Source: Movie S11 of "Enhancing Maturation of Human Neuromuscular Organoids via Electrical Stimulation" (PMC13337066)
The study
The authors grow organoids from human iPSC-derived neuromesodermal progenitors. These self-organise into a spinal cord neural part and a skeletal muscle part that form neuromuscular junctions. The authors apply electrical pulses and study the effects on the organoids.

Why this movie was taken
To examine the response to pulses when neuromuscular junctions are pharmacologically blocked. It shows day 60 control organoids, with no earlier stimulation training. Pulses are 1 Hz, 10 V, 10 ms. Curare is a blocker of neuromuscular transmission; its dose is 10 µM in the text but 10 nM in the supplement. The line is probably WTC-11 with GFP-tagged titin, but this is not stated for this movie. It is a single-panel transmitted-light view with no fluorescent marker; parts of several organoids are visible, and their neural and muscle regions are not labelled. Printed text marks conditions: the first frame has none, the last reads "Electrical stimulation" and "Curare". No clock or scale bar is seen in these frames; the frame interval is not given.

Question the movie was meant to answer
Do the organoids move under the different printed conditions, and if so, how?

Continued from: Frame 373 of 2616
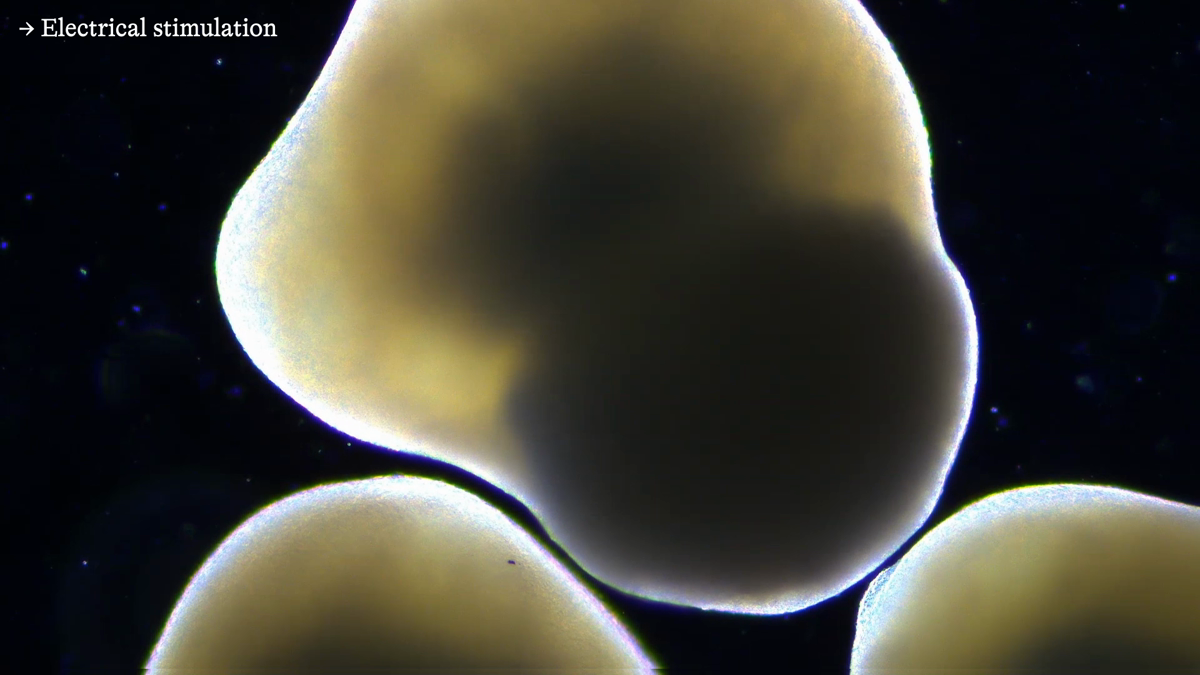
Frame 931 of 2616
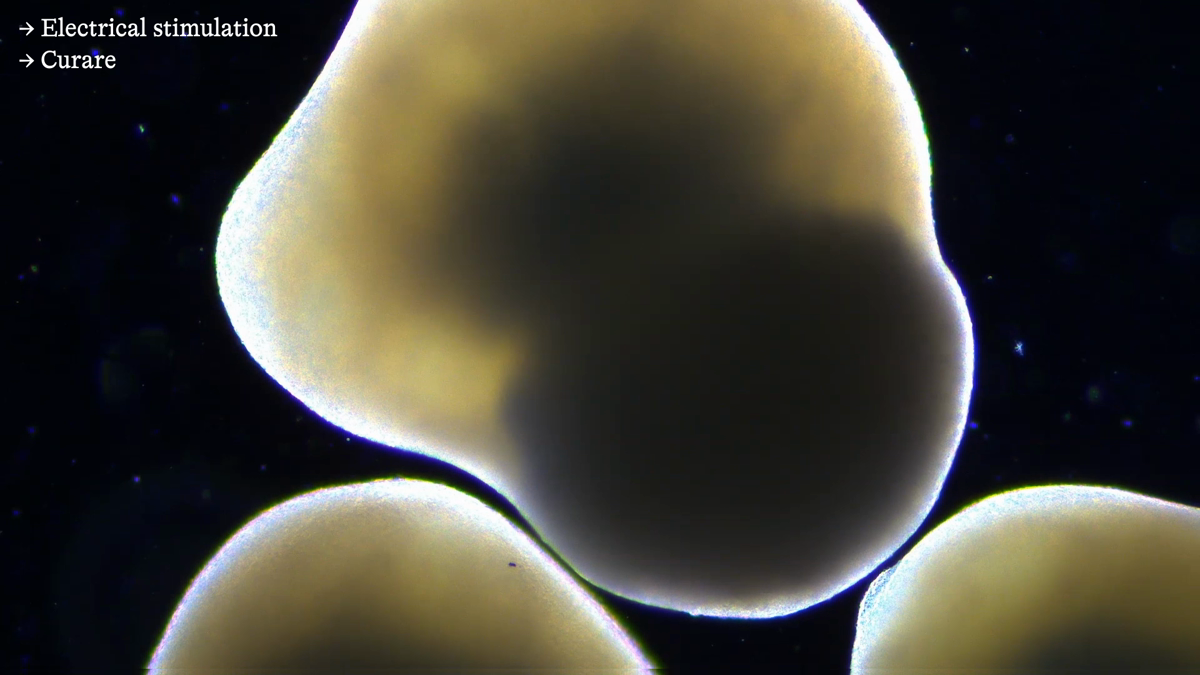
The large organoid keeps twitching throughout this long stretch of stimulation, about 28 cycles at a steady repeat of 24 frames. The dense lobe's inward excursion starts a little above 1% of its width and settles near 0.9 to 1%, with the lighter tip bulging outward in step. The fibres are therefore still excited, shortening and relaxing with nearly every presumed pulse, and neither fatigue nor lost recruitment is evident.

The organoid also changes posture slowly. Over roughly the first half of the interval the relaxed lobe creeps further in, until its resting position is displaced from the unstimulated one by about as much as a single twitch, and then it holds. Its base first sits higher and later sinks part of the way back. Incomplete relaxation between pulses could do this, but so could slow resettling of the whole organoid among its neighbours, because its lighter tip has moved outward too.

"Curare" is printed only in the last fifteen to twenty frames. The twitch seen under that label is as large as those just before it and arrives on the same rhythm, so transmission shows no sign of failing yet. The movie does not show when the drug reached the tissue, and curare would also need time to diffuse to junctions deep inside.

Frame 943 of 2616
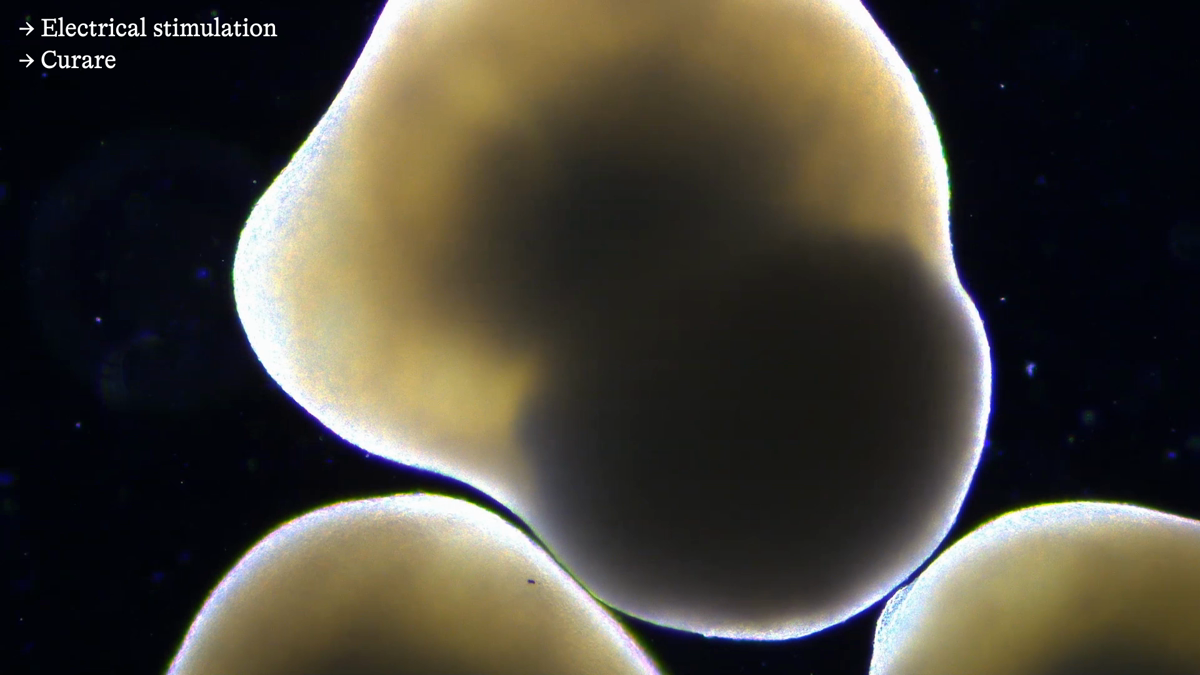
The record almost certainly passes from one recording to another here, so this interval says little about the muscle. All three organoids shift together within a few frames, which fibres in one organoid could not do. The suspended particles change their arrangement relative to the tissue, and the next contraction cycle does not continue the old rhythm. The dish still appears to be moving as the new view begins and then comes to rest. Several particles near the lobe look like the same ones, so the gap may be short, but its length is unknown. Curare may have been added during it, though that is a guess.

Once the shared shift is discounted, the large organoid keeps nearly the same shape. Its lobe base sits lower between the neighbours, by about 1% of the lobe's width, and its outer margin slightly further out, so the drawn-in posture has partly relaxed across the gap. Less residual shortening or passive resettling during handling could explain this.

The interval is shorter than one twitch cycle, so the absence of a complete twitch is not evidence of receptor block.

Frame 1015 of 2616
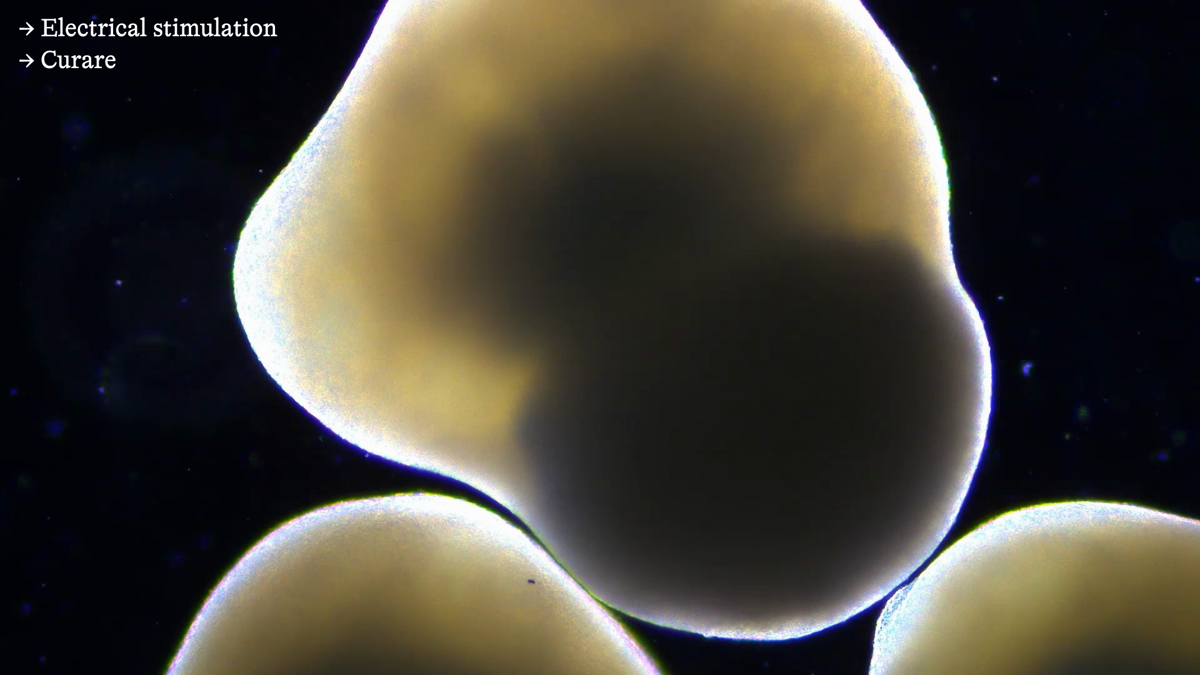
The large organoid twitches under stimulation and curare, about three times in this interval and at the same 24-frame repeat as before the label. The dense lobe's outer margin draws in by about 0.9% of its width each time and eases back, the lighter tip bulges outward in step, and the nearest particles are carried along, while the neighbours hardly move. The interval is almost exactly three cycles long, so its first and last postures look alike.

The twitches are close in size to those before curare was printed, so no block of the mechanical response is visible. Curare should stop acetylcholine from opening the receptors while leaving the muscle membrane excitable, and 10 ms pulses could then excite fibres directly. In human stem-cell-derived myotubes cultured without motor neurons, long field pulses alone evoke contractions at 0.33 to 1 Hz (PMC7712960). The alternative is that the block is incomplete, either because the drug has not reached the deeper junctions or because the dose is low. The steady return to the same relaxed position argues against a sustained contracture.

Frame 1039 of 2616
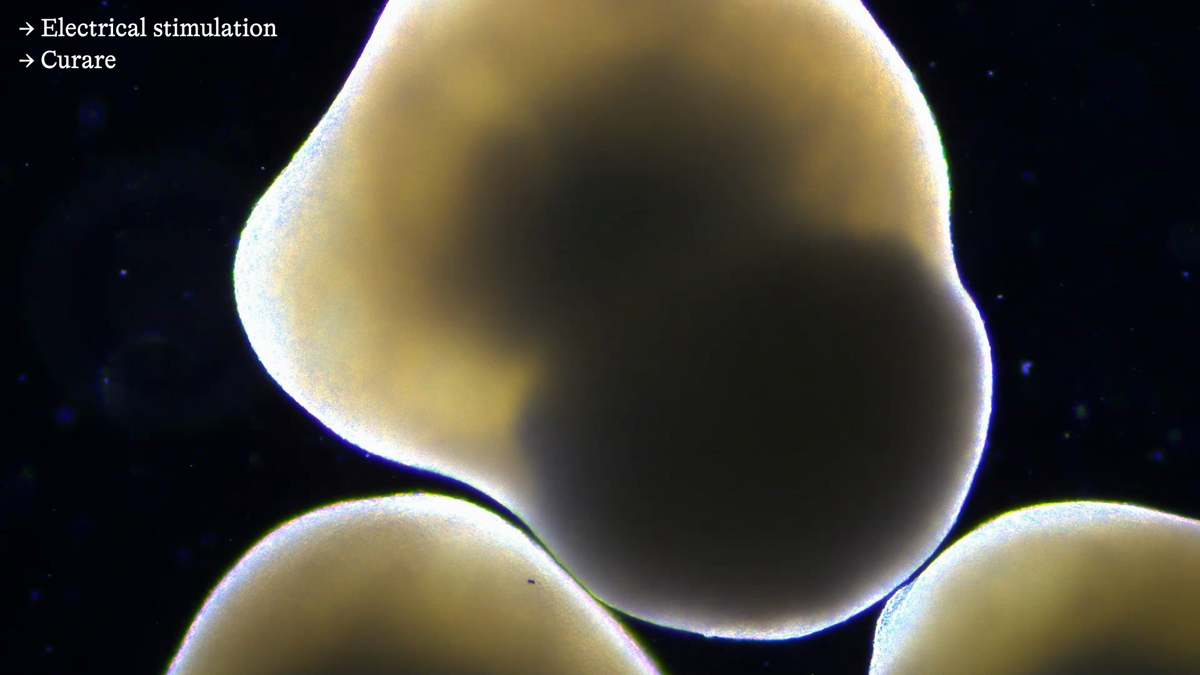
The large organoid makes one more twitch under stimulation and curare. The dense lobe's outer margin draws in by about 0.7% of its width before mid-interval and then eases back to its starting position, while the nearest particles make a similar inward-and-back movement. The neighbours hardly move, so this is not the shared shift seen earlier. The single excursion is what one cycle of the 24-frame rhythm should give in an interval of this length.

The fibres can therefore still be excited, shorten and relax, so muscle contractility is intact and the movement does not depend entirely on junctions that curare has blocked. A 10 ms pulse may be depolarising fibre membranes directly, bypassing the receptors. Incomplete block is equally possible, especially given the uncertain dose and slow diffusion into deep tissue.

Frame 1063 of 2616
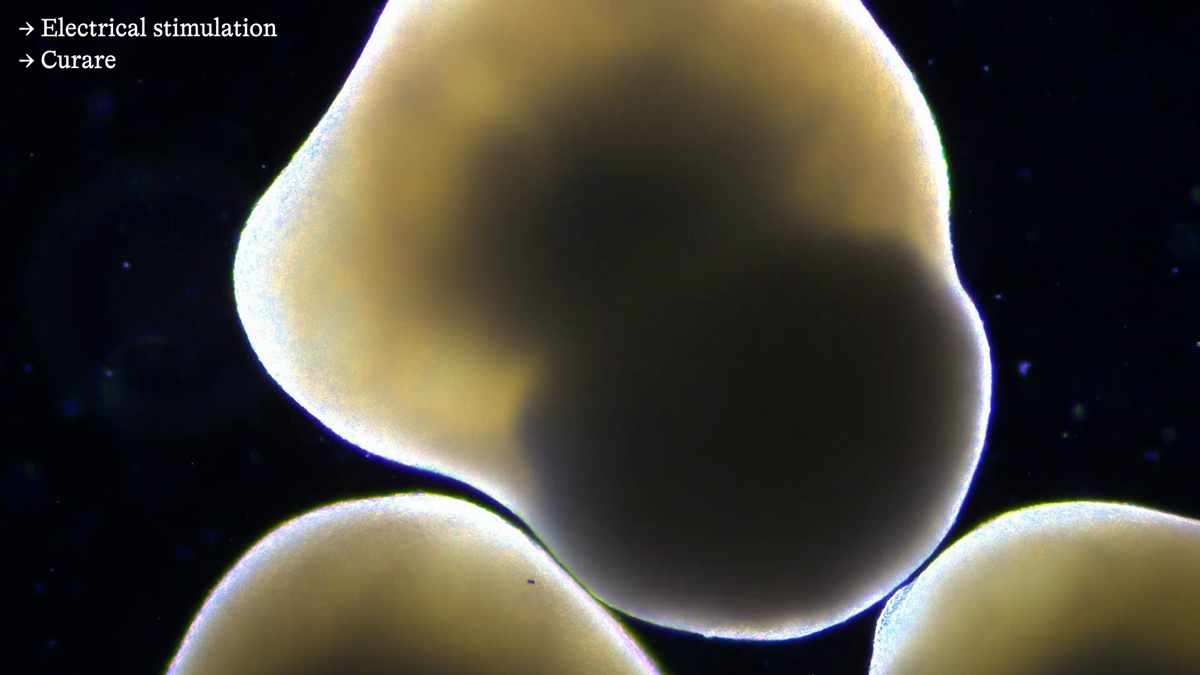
The large organoid twitches again under stimulation and curare. Its dense lobe draws in before mid-interval by about 0.7% of its width, much as in the last note, then eases back to its starting position or slightly beyond. The nearest particles reverse direction with it, while a more distant one keeps drifting one way and the neighbours hardly move, so a shared stage movement is unlikely.

The repeat stays at one twitch per 24 frames, which is 1 Hz if the movie runs near 24 frames per second. The muscle evidently still couples excitation to calcium release and shortening. Direct depolarisation of fibre membranes by the 10 ms pulses would explain twitches that survive receptor block; incomplete block would look the same. A block of most junctions would be expected to remove any share of the response carried by motor axons, and no large share has visibly gone.

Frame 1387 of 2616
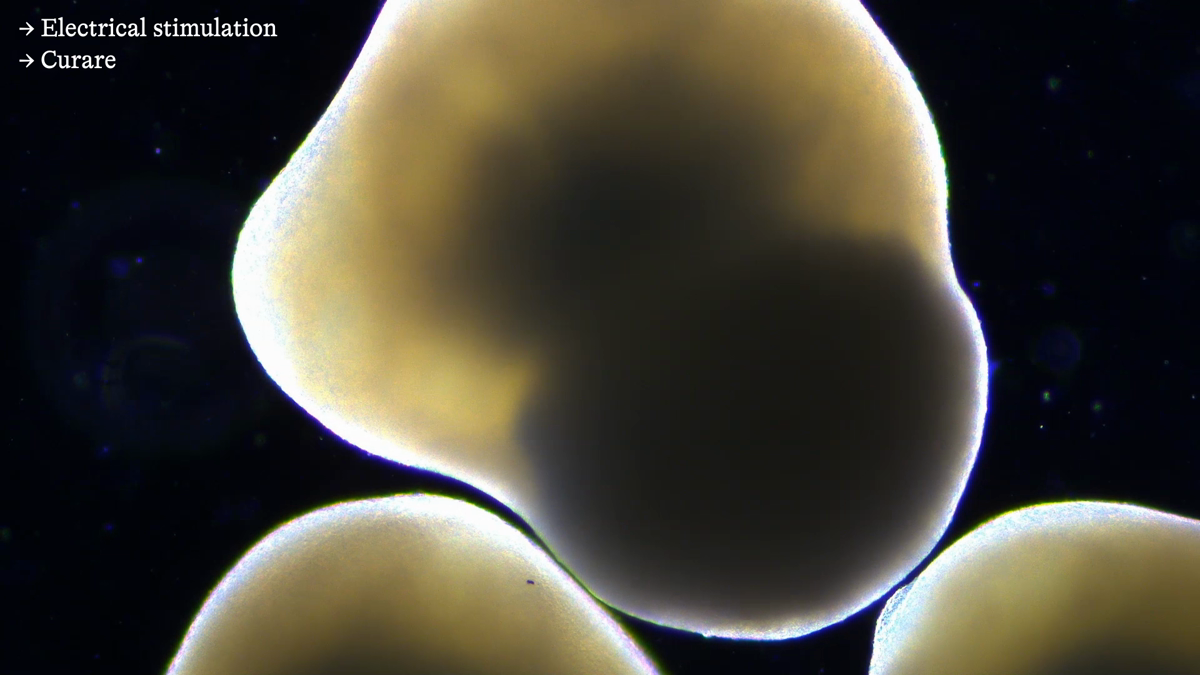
The large organoid is still twitching well into the curare period, about 13 more times at a steady repeat of 24 frames, regular enough to make pulse-driven contraction likely. Its dense lobe draws in within about a quarter of each cycle, then eases out more slowly. As it draws in, the lighter region's far tip moves outward by a smaller amount. The organoid is thus partly carried toward that tip and partly shortened along its length. Nearby particles step along with each contraction on top of a slow drift, and beyond the lighter tip these steps die away with distance, as expected of fluid displaced by the tissue. The neighbour beneath the flank is rocked by a fraction of this, mostly near the contact; the other hardly moves.

The rhythm suits 1 Hz if the movie runs near 24 frames per second. The lobe returns close to its earlier outward position each time, so the fibres still relax without contracture. The twitch is only slightly smaller than at the start of this recording.

Persistence favours direct membrane depolarisation, bypassing blocked receptors, over junctional transmission, but incomplete block remains possible.

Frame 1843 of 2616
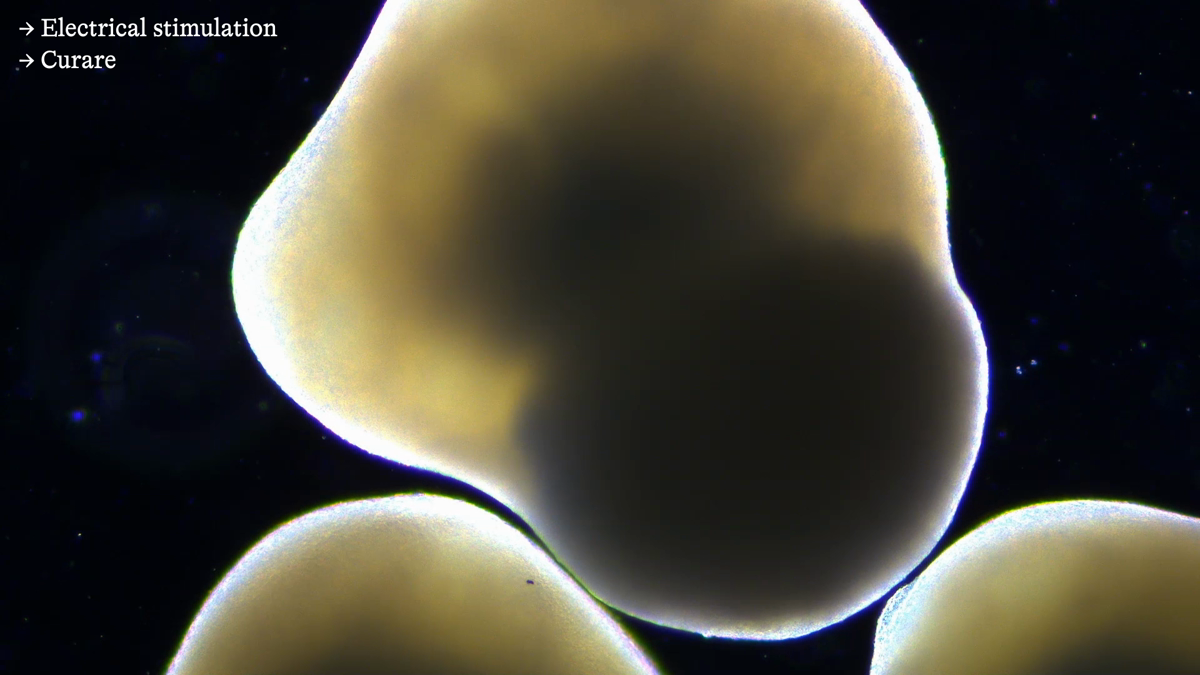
The large organoid is still twitching under stimulation and curare, and its muscle has kept much the same state through about 19 more cycles. The dense lobe's outer margin keeps easing out and drawing back by about 0.7 to 0.8% of its width, a little less than earlier under curare, while the neighbours hardly move. The repeat stays at 24 frames, as in the last note.

The lobe's contracted posture matches the earlier one, so shortening has not accumulated into contracture, nor has the tissue slackened. Fibres are therefore probably still re-sequestering calcium between excitations. The small decline in excursion could be mild fatigue or slightly less complete relaxation, and it is too gradual to point to a drug effect by itself.

Longer exposure should have let curare reach deeper junctions. The lasting response therefore modestly favours direct pulse excitation of muscle, but incomplete block is still possible because the dose is uncertain and the block was not tested independently.

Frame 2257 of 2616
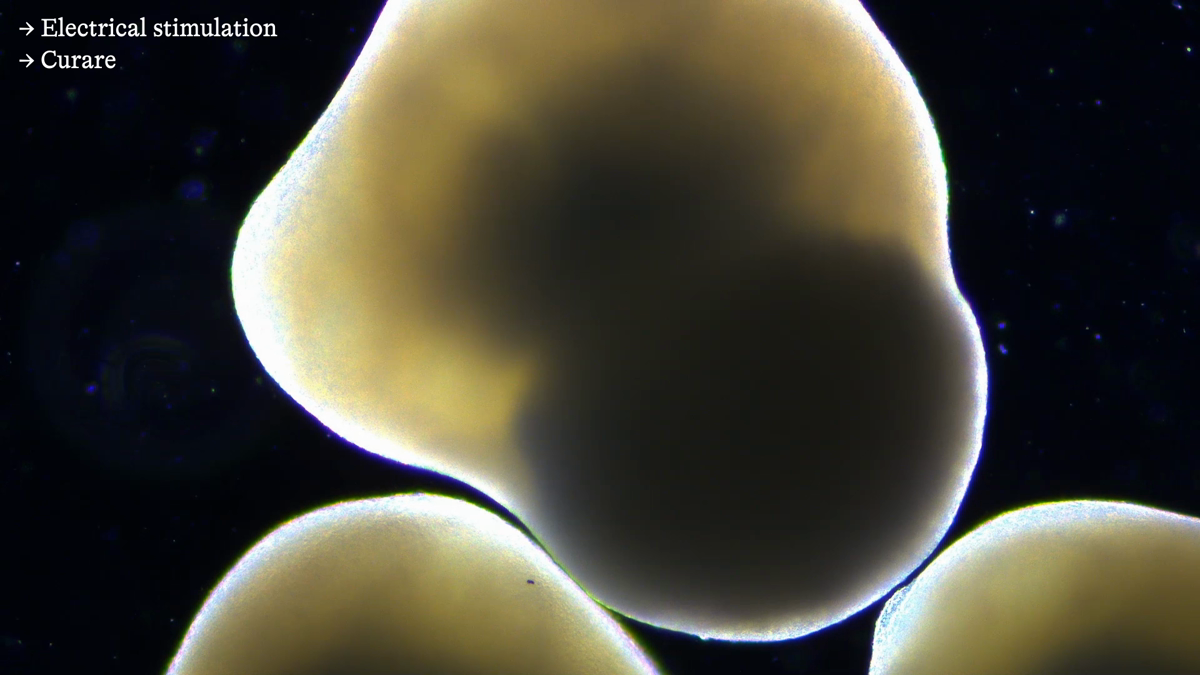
The large organoid is still twitching under stimulation and curare, and its muscle has held much the same working state over about 17 more cycles. Its dense lobe draws in by about 0.7 to 0.8% of its width every 24 frames and eases back each time. The lobe's outer margin returns close to its earlier posture, so neither contracture nor progressive loss of tone is evident. Late in the interval the lobe's base begins to settle slowly outward toward the gap between the neighbours, which hardly move.

Suspended particles step toward the lobe with each inward phase. On the lobe's side some more distant ones take steps as large as those beside the margin, so the tissue may not simply be dragging the fluid, whereas beyond the lighter tip the steps shrink with distance, as tissue-driven flow should. The pulses may also move particles or medium directly, so particle jerks are weaker evidence of muscle force than the organoid's own change of shape.

That change of shape still favours pulse-evoked shortening, probably by direct excitation of muscle. Its persistence does not exclude incomplete receptor block.

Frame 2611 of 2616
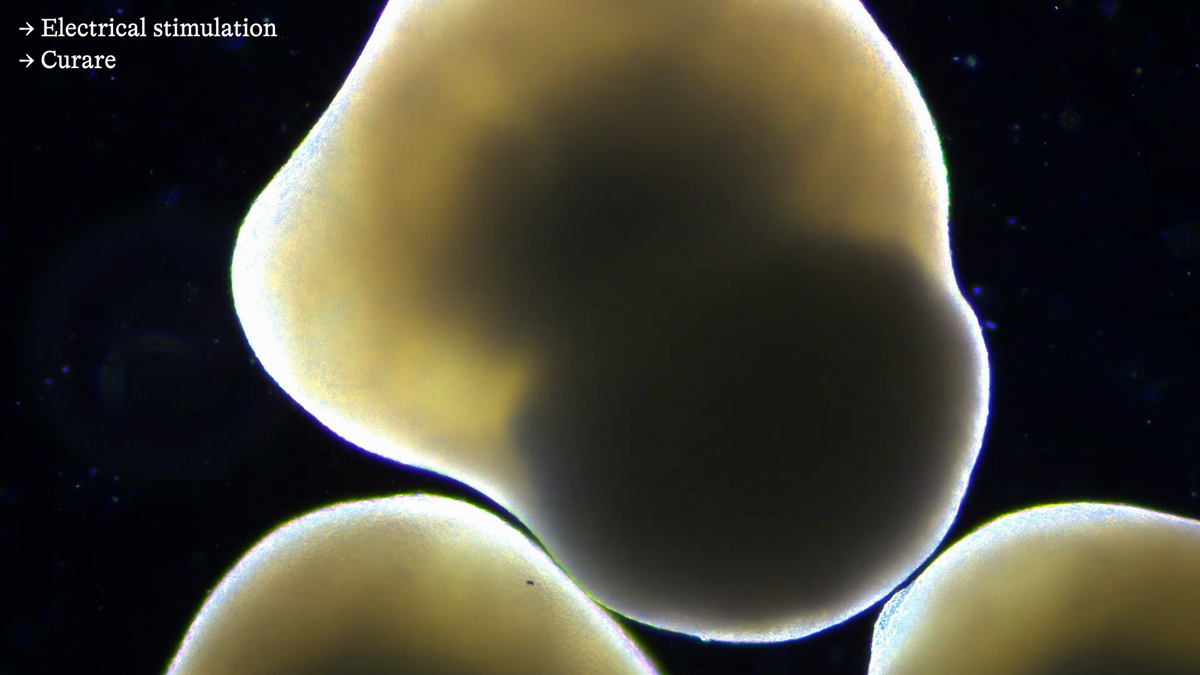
The large organoid is still twitching at the end of the movie, after about 15 more cycles at the same 24-frame repeat, so stimulation under the curare label has not abolished its response to pulses. Its dense lobe's outer margin now draws in by only about 0.5% of its width, against about 0.7% at the start of this interval. The base moves more with each twitch than before and the lighter tip as much as ever, so the direction of the pull has changed along with its size. Nearby particles step inward at the same moments, while the neighbours hardly move.

Even when drawn in, the lobe's margin sits slightly farther out than in the last view, and its base continues to settle outward. This argues against contracture and could reflect reduced resting tension or passive resettling, which would also alter how the tissue is displaced. Mild fatigue is possible, but a smaller movement at one margin does not prove weaker force.

The fibres can evidently still release calcium, shorten and relax. Direct membrane depolarisation by the 10 ms pulses remains the likeliest explanation, with incomplete block the main alternative. Motor axons may contribute to the response, but the twitch shows no abrupt loss at the curare label, only a slow decline. Only this organoid moved clearly on its own, and it did so only under stimulation.

